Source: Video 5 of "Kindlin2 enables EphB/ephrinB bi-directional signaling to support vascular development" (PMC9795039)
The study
The authors ask whether the adaptor protein kindlin2 works with the cytoplasmic tail of ephrinB2, a membrane ligand for EphB4 receptors, using binding assays, cultured cells and zebrafish embryos. In fish, ephrinb2a is normally made in arterial but not venous endothelial cells.

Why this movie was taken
One-cell embryos were injected with 500 pg of mRNA for zebrafish ephrinb2a (4A), in which the four residues of the tail's NIYY motif, a candidate kindlin2-binding site, are replaced by alanines. Companion movies show embryos given wild-type ephrinb2a mRNA and uninjected embryos. This is one embryo at 30 hours post-fertilisation, in a single panel that appears to be transmitted light with no fluorescent marker visible. Lines and arrowheads were added by the authors: red outlines the lumen of the artery, blue that of the vein, and arrowheads mark the direction of blood flow. Frame interval, playback speed and scale are not stated.

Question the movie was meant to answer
How do blood cells move through the artery and vein of an embryo given ephrinb2a (4A) mRNA?

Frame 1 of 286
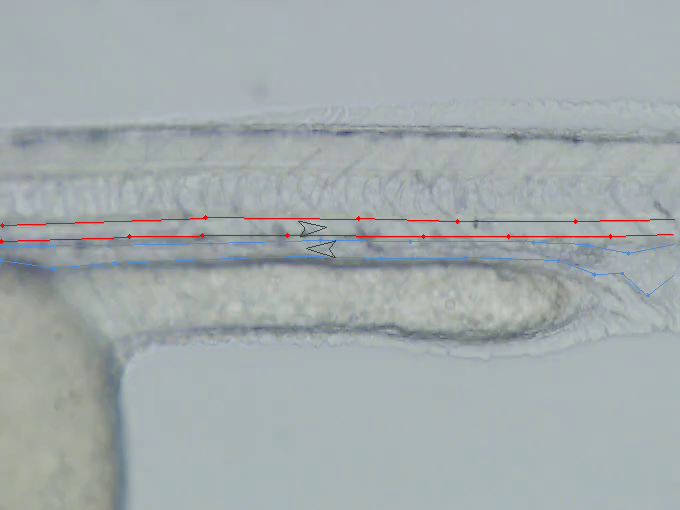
This is the trunk of a 30-hour zebrafish embryo in side view, with the yolk ball toward the head and the yolk extension beneath the body. The dorsal aorta lies under the notochord and somites, and the posterior cardinal vein runs between it and the yolk extension. Normally the heart drives primitive red cells tailward through the aorta, and they return headward through the vein, as the authors' arrowheads indicate.

From other work, arterial ephrinB2 and venous EphB4 help endothelial cells sort into these two vessels. Injected mRNA reaches tissues broadly, so ephrinB2a could also be made in venous cells. The 4A version asks whether any effect of that misexpression on the vessels and their blood flow depends on the tail's NIYY motif, where kindlin2 may bind.

In this embryo the trunk is well formed, and the authors trace two separate, continuous lumens: a fairly even artery, and a vein that becomes broader and more irregular behind the yolk extension, probably where the caudal venous plexus begins. Both vessels therefore appear to have formed, though the tracing is the authors' interpretation. Dark specks along them could be blood cells or pigment cells; only movement will separate these and show whether blood is circulating.

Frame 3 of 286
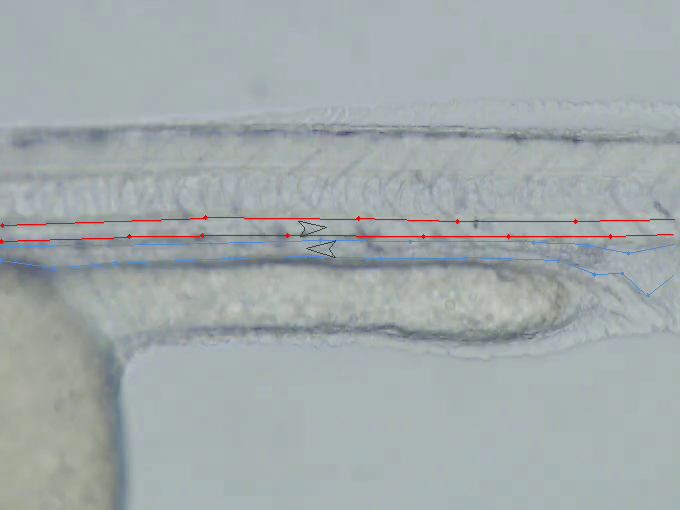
Blood is already returning headward through the posterior cardinal vein in these first frames. Faint dark dots, probably primitive red cells, shift along the vein over the front half of the yolk extension, each frame by about two thirds of the aorta's traced width. One distinct dot can be followed at successive positions from frame 1 to 3. In the aorta the faint dots also change from frame to frame, but three frames are too few to follow one securely, because cells there may travel further per frame and are easily confused with one another.

The larger dark patches over the mid-trunk aorta keep their position and shape, and one is irregular and extends across the boundary between artery and vein. That fits cells fixed in the tissue, probably young melanophores starting to pigment at this age. This begins to separate the specks: the large ones are fixed, while the small pale ones in the vein are carried by flow. The primitive red cells give little contrast at 30 hours, so the stream is easy to miss in single frames.

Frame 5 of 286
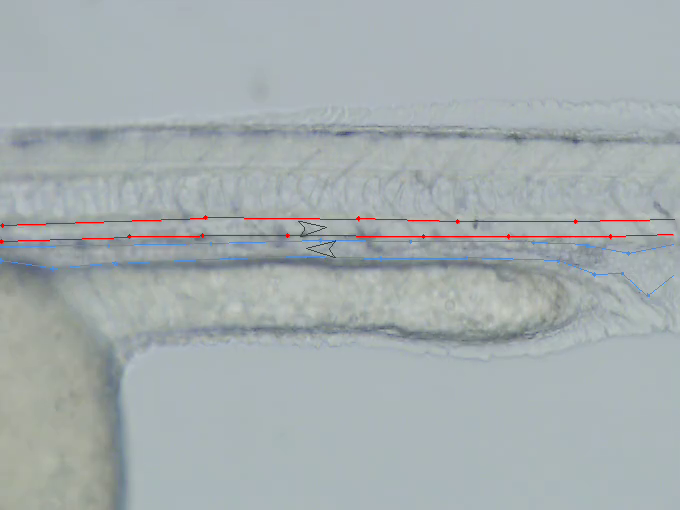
The vein keeps carrying cells headward at the same pace, about two thirds of the aorta's width per frame, so return flow is steady over these few frames. The melanophore-like cells beside the aorta keep their places, which shows that the moving dots belong to the blood and not to a shift of the body. The trunk itself does not twitch.

One place to watch is the vein just behind the tip of the yolk extension, where a grainy, darker patch lies inside the traced lumen. It could be primitive blood cells held in or passing through the caudal vein, since in zebrafish the posterior blood island lies near here. It could equally be fixed tissue or pigment above or below the vessel. Over so few frames no direction of movement can be made out within it.

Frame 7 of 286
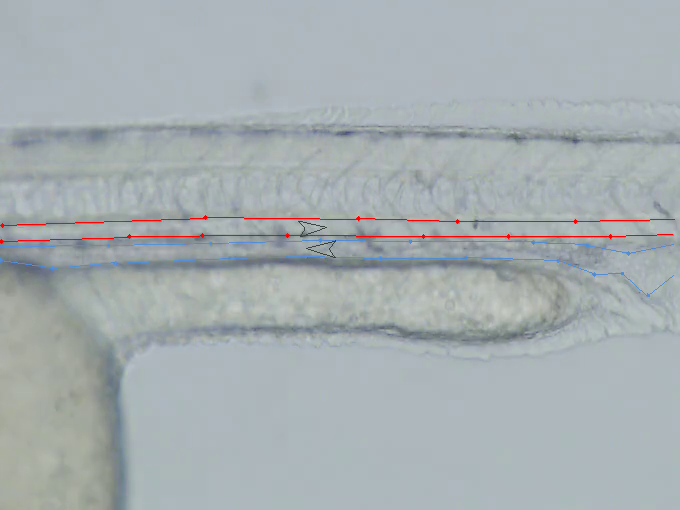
The aorta carries cells tailward while the vein beneath carries them headward, so the two vessels work as the two limbs of a circulation. Arterial cells appear to be slowing: in frames 1–7 their step falls from roughly one and a half aortic widths per frame to a little over half a width. The venous step stays near two thirds of a width. This is what ebbing flow after a heartbeat would look like, since arterial flow at this age is normally pulsatile and venous return smoother. These few frames cover only part of one beat, however, so a rhythm is not yet shown.

A small dark body at the boundary between artery and vein, near the yolk ball, keeps its place and is probably another pigment cell or other fixed tissue. The grainy patch in the vein behind the yolk extension also remains, still compatible with blood cells or with tissue outside the lumen.

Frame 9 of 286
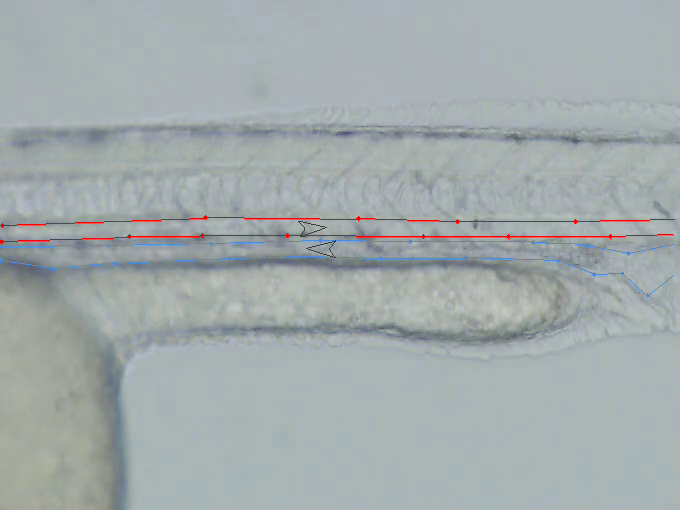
Opposite streams continue in the two vessels: cells move tailward in the aorta, now at their slower pace, and headward in the vein. The grain inside both lumens changes much more than the faint flicker in the notochord and yolk, where nothing flows, and only the vessel grain shifts in a consistent direction. That makes blood cells, not image noise, the source of the movement.

The dark body between artery and vein near the yolk ball again stays put, which strengthens its reading as fixed tissue, probably a pigment cell. The grainy patch in the vein behind the yolk extension has not moved as a whole, so it could still be held blood cells or overlying tissue. Flow in both directions argues against a complete block in this embryo, but one embryo cannot by itself show what ephrinb2a (4A) does.

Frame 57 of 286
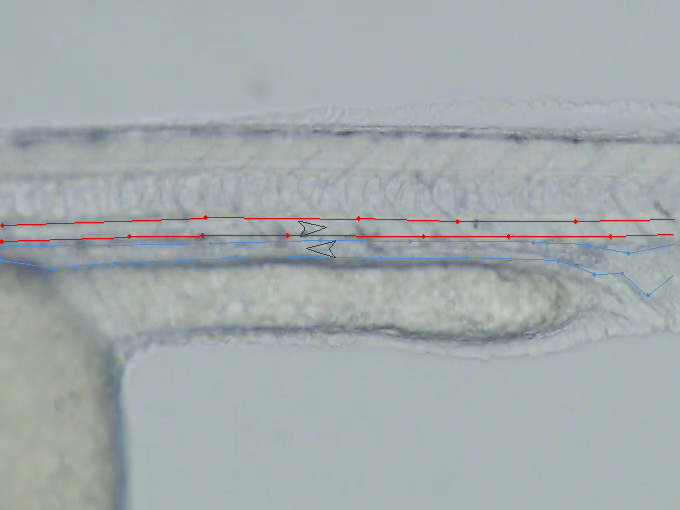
The heart's pulse is now readable in both vessels. Over this interval the tailward stream in the aorta surges and ebbs about every 15 frames, with surges near frames 31 and 47, and the headward stream in the vein quickens near frames 19, 32 and 49. Arterial cells go from slow creeping to more than one and a half aortic widths per frame. Venous cells vary less, from about half to nearly one width. The field-wide tint change repeats about every 8 frames and includes the empty medium, so it is a lighting effect and not the heartbeat.

The dark bodies beside the aorta, and the one between artery and vein near the yolk ball, hold their places over some fifty frames, as pigment cells or other fixed tissue should.

The caudal vein patch keeps its place as a whole, but grain within it drifts headward at about half an aortic width per frame, slower than in the trunk vein. So blood cells are passing through the patch, and the trunk vein is being fed from the tail. The wider vessel there would slow them.

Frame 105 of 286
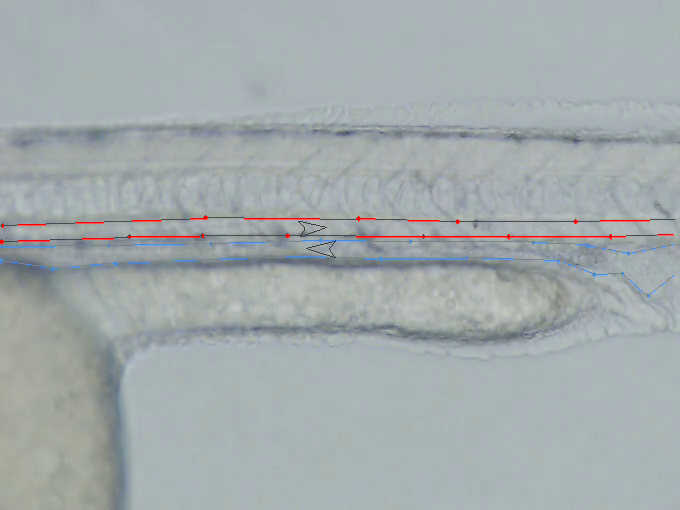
The circulation keeps its rhythm, with arterial surges near frames 63, 78 and 92, again about 15 frames apart. The vein quickens about two frames after each one, near frames 65, 80 and 95, so the pulse reaches the return limb and is damped there. The heart is the likely driver of both: pressure may pass through the connected vessels, or the aorta may press on the vein beside it, and these frames do not separate the two.

Grain in the caudal vein patch still drifts headward, so cells are moving through it and the patch is not simply a stalled clot. The patch as a whole becomes neither darker nor paler, as expected if cells leave as fast as others arrive.

No growing dark mass appears inside either lumen, and none collects in the tissue around them, so there is no sign of progressive pooling or a large bleed. The pigment-like bodies along the aorta remain in place.

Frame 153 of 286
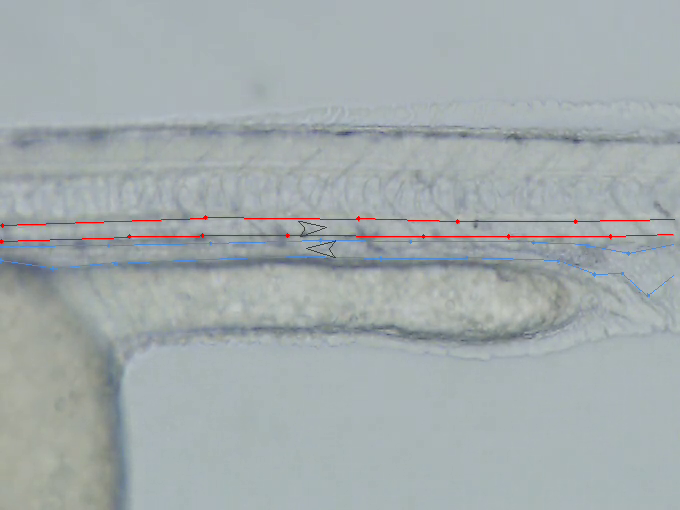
Blood flow through both vessels is unchanged in direction and rhythm. Arterial surges fall near frames 107, 121 and 138, and venous ones near 111, 125 and 141. A dark cell or small group in the vein can be followed headward between about frames 123 and 138, covering about ten aortic widths in roughly one heartbeat. In the aorta a dark cell creeps tailward from about frame 129 and then speeds up as the next surge builds, so the same cell is alternately slowed and pushed by the heart's cycle.

The caudal vein patch keeps its place and its overall texture, while grain within it goes on drifting headward at about half an aortic width per frame. The likeliest reading is a fixed background, such as vessel wall or tissue above it, with blood cells moving past.

The pigment-like bodies beside the aorta keep their shape and position, and neither lumen gains a mass of cells. Flow is therefore sustained in this ephrinb2a (4A) embryo.

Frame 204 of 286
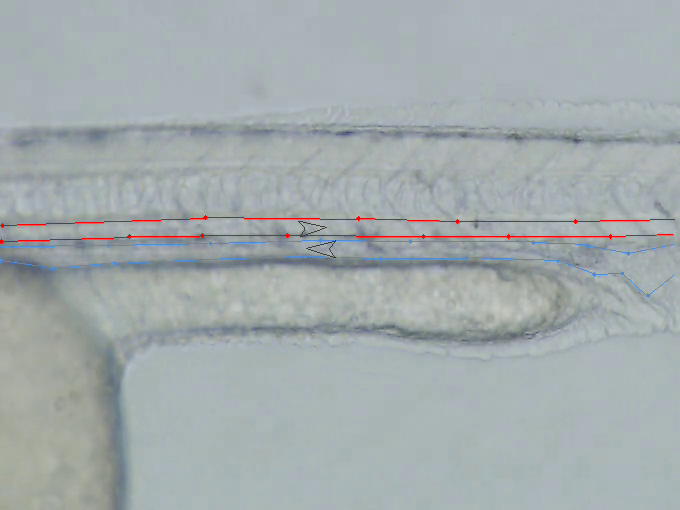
The circulation stays steady: the aorta carries four more surges of cells tailward, near frames 154, 169, 184 and 199, and the vein answers each about two or three frames later. The venous stream never reverses and varies only between about half and four fifths of an aortic width per frame. Arterial flow slows strongly between surges, with no sustained run headward. That differs from cells rocking back and forth in a blocked vessel.

The caudal vein patch remains, with faint headward drift inside it and no change in its overall darkness, so cells are passing and not collecting there. The pigment-like bodies beside the aorta hold their places, and the trunk neither bends nor twitches, so body movement is not creating the apparent flow.

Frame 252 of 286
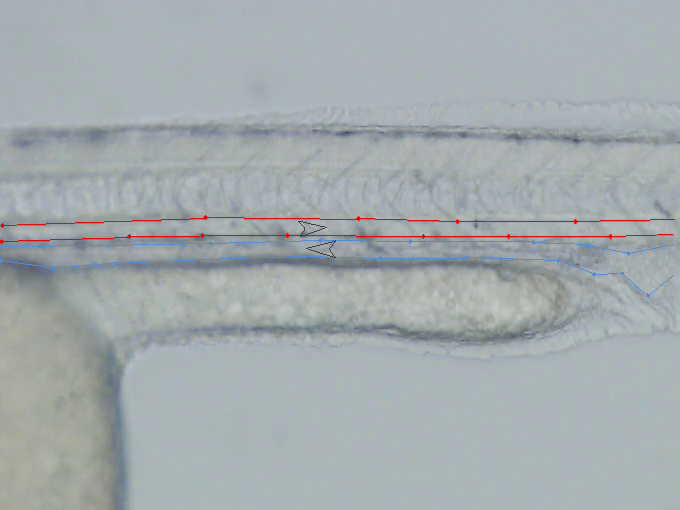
Blood keeps moving tailward in the aorta and headward in the vein, with arterial surges near frames 215, 230 and 245 and venous ones following. The rhythm has not drifted from about 15 frames per beat, so the heart's pace relative to the recording is constant. No cells build up in either vessel, and the pigment-like bodies along the aorta keep their places.

A small dark dot at the roof of the aorta, above the rear half of the yolk extension, stays at the same position with nearly constant darkness while cells stream along the vessel. It is therefore fixed tissue, probably a pigment cell, and not a passing red cell.

Movement of the grain is strongest in the aorta over the front half of the yolk extension and much fainter toward the tail. The notochord above stays sharp along this length, but the vessels lie at their own depth, so focus, cell contrast or fewer cells in the rear aorta could each explain the fading.

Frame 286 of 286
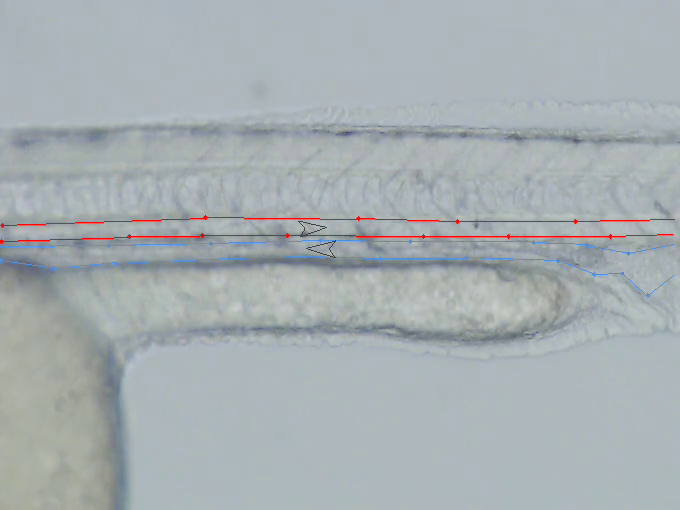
The embryo ends the movie with both limbs of the trunk circulation running: cells still move tailward in the aorta, with surges near frames 260 and 276, and headward in the vein. At about 15 frames per beat, the movie spans about 19 heartbeats. Venous cells travel about ten aortic widths in each beat.

Taken over the whole movie, a faint tailward drift can also be detected in the rear aorta as far as the region behind the yolk extension. It is much weaker than in front but exceeds the chance drift in notochord and muscle. Together with the headward stream emerging from the caudal vein, this indicates that blood reaches the tail and returns. The turn from artery to vein lies outside the view, and a small early leak between the two vessels cannot be excluded.

The body between the two vessels near the yolk ball, the pigment-like cells and the caudal vein patch keep their places, and no pooling or bleeding appeared. This embryo, given ephrinB2a lacking its NIYY motif, thus has a normally directed, pulsatile circulation. How far the motif matters depends on comparison with embryos given the wild-type mRNA.

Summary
In a 30-hour zebrafish, the heart normally drives primitive red cells tailward through the dorsal aorta, and they return headward through the posterior cardinal vein. From other work, arterial ephrinB2 and venous EphB4 help endothelial cells sort into these vessels. Injected mRNA could place ephrinB2a in venous cells too; the 4A form tests whether any effect needs the tail's NIYY motif.

In this embryo the authors trace two separate, continuous lumens, and blood moves through both from frame 1 to 286: tailward in the aorta, headward in the vein. Aortic cells surge about every 15 frames, and the vein quickens about two frames later with a smaller swing. The field-wide tint change repeats about every 8 frames, also in empty medium, so it is not the heartbeat. Pigment-like cells beside the aorta stayed put, the trunk did not twitch, and no pooling or bleeding appeared. Blood cells drift headward through the caudal vein patch, more slowly than in the trunk vein.

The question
Blood cells in this ephrinb2a (4A) embryo move in the normal directions and without interruption: tailward in pulses through the aorta and headward, more smoothly, through the vein. Between surges aortic cells slow to roughly half the vessel's width per frame and then reach about one and a half widths; venous cells range from about half to four fifths. The movie spans about 19 beats. True speed and heart rate are unknown because the frame interval and scale are not stated.

Headward flow emerges from the caudal vein behind the yolk extension, and a faint tailward drift continues along the rear aorta. This supports a loop that reaches the tail, though the turn itself is outside the view. It argues against a complete block of the aorta or a shunt that takes all the blood; a small shunt cannot be excluded. The uninjected companion embryo and the second 4A embryo show the same opposite directions of flow. The authors describe blocked or short-circuited flow in their wild-type-mRNA movies, so the contrast is consistent with a role for the NIYY motif. One embryo cannot establish that, and the movie does not report kindlin2 binding or how much protein was made.

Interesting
1. Moving grain is strong in the aorta over the front half of the yolk extension but fades toward the tail. Focus or low contrast is likely; fewer cells in the rear aorta, with some crossing early into the vein, is possible. No coherent crossing was seen. Confidence in the cause is low. Imaging gata1:dsRed red cells with kdrl:GFP endothelium would count cells passing each level.

2. The vein pulses at the arterial rhythm, about an eighth of a beat later. Pressure passing round the loop, suction by the heart, or the aorta pressing on its neighbour could each cause this. I am confident of the pulse, not of its cause. High-speed imaging of heart, both vessel walls and red cells together would separate these.

3. The caudal vein patch combines a fixed texture with blood cells drifting headward through it (for example frames 10–105). A wider, branching plexus probably slows them. In other embryos at 30 hours, raising the heart rate with isoprenaline sped red cells in this plexus by about 30% and accelerated its growth (PMC6026200), so normal flow here may itself help shape the vein. Comparing plexus growth with red-cell speed in 4A, wild-type-mRNA and uninjected siblings would test this.

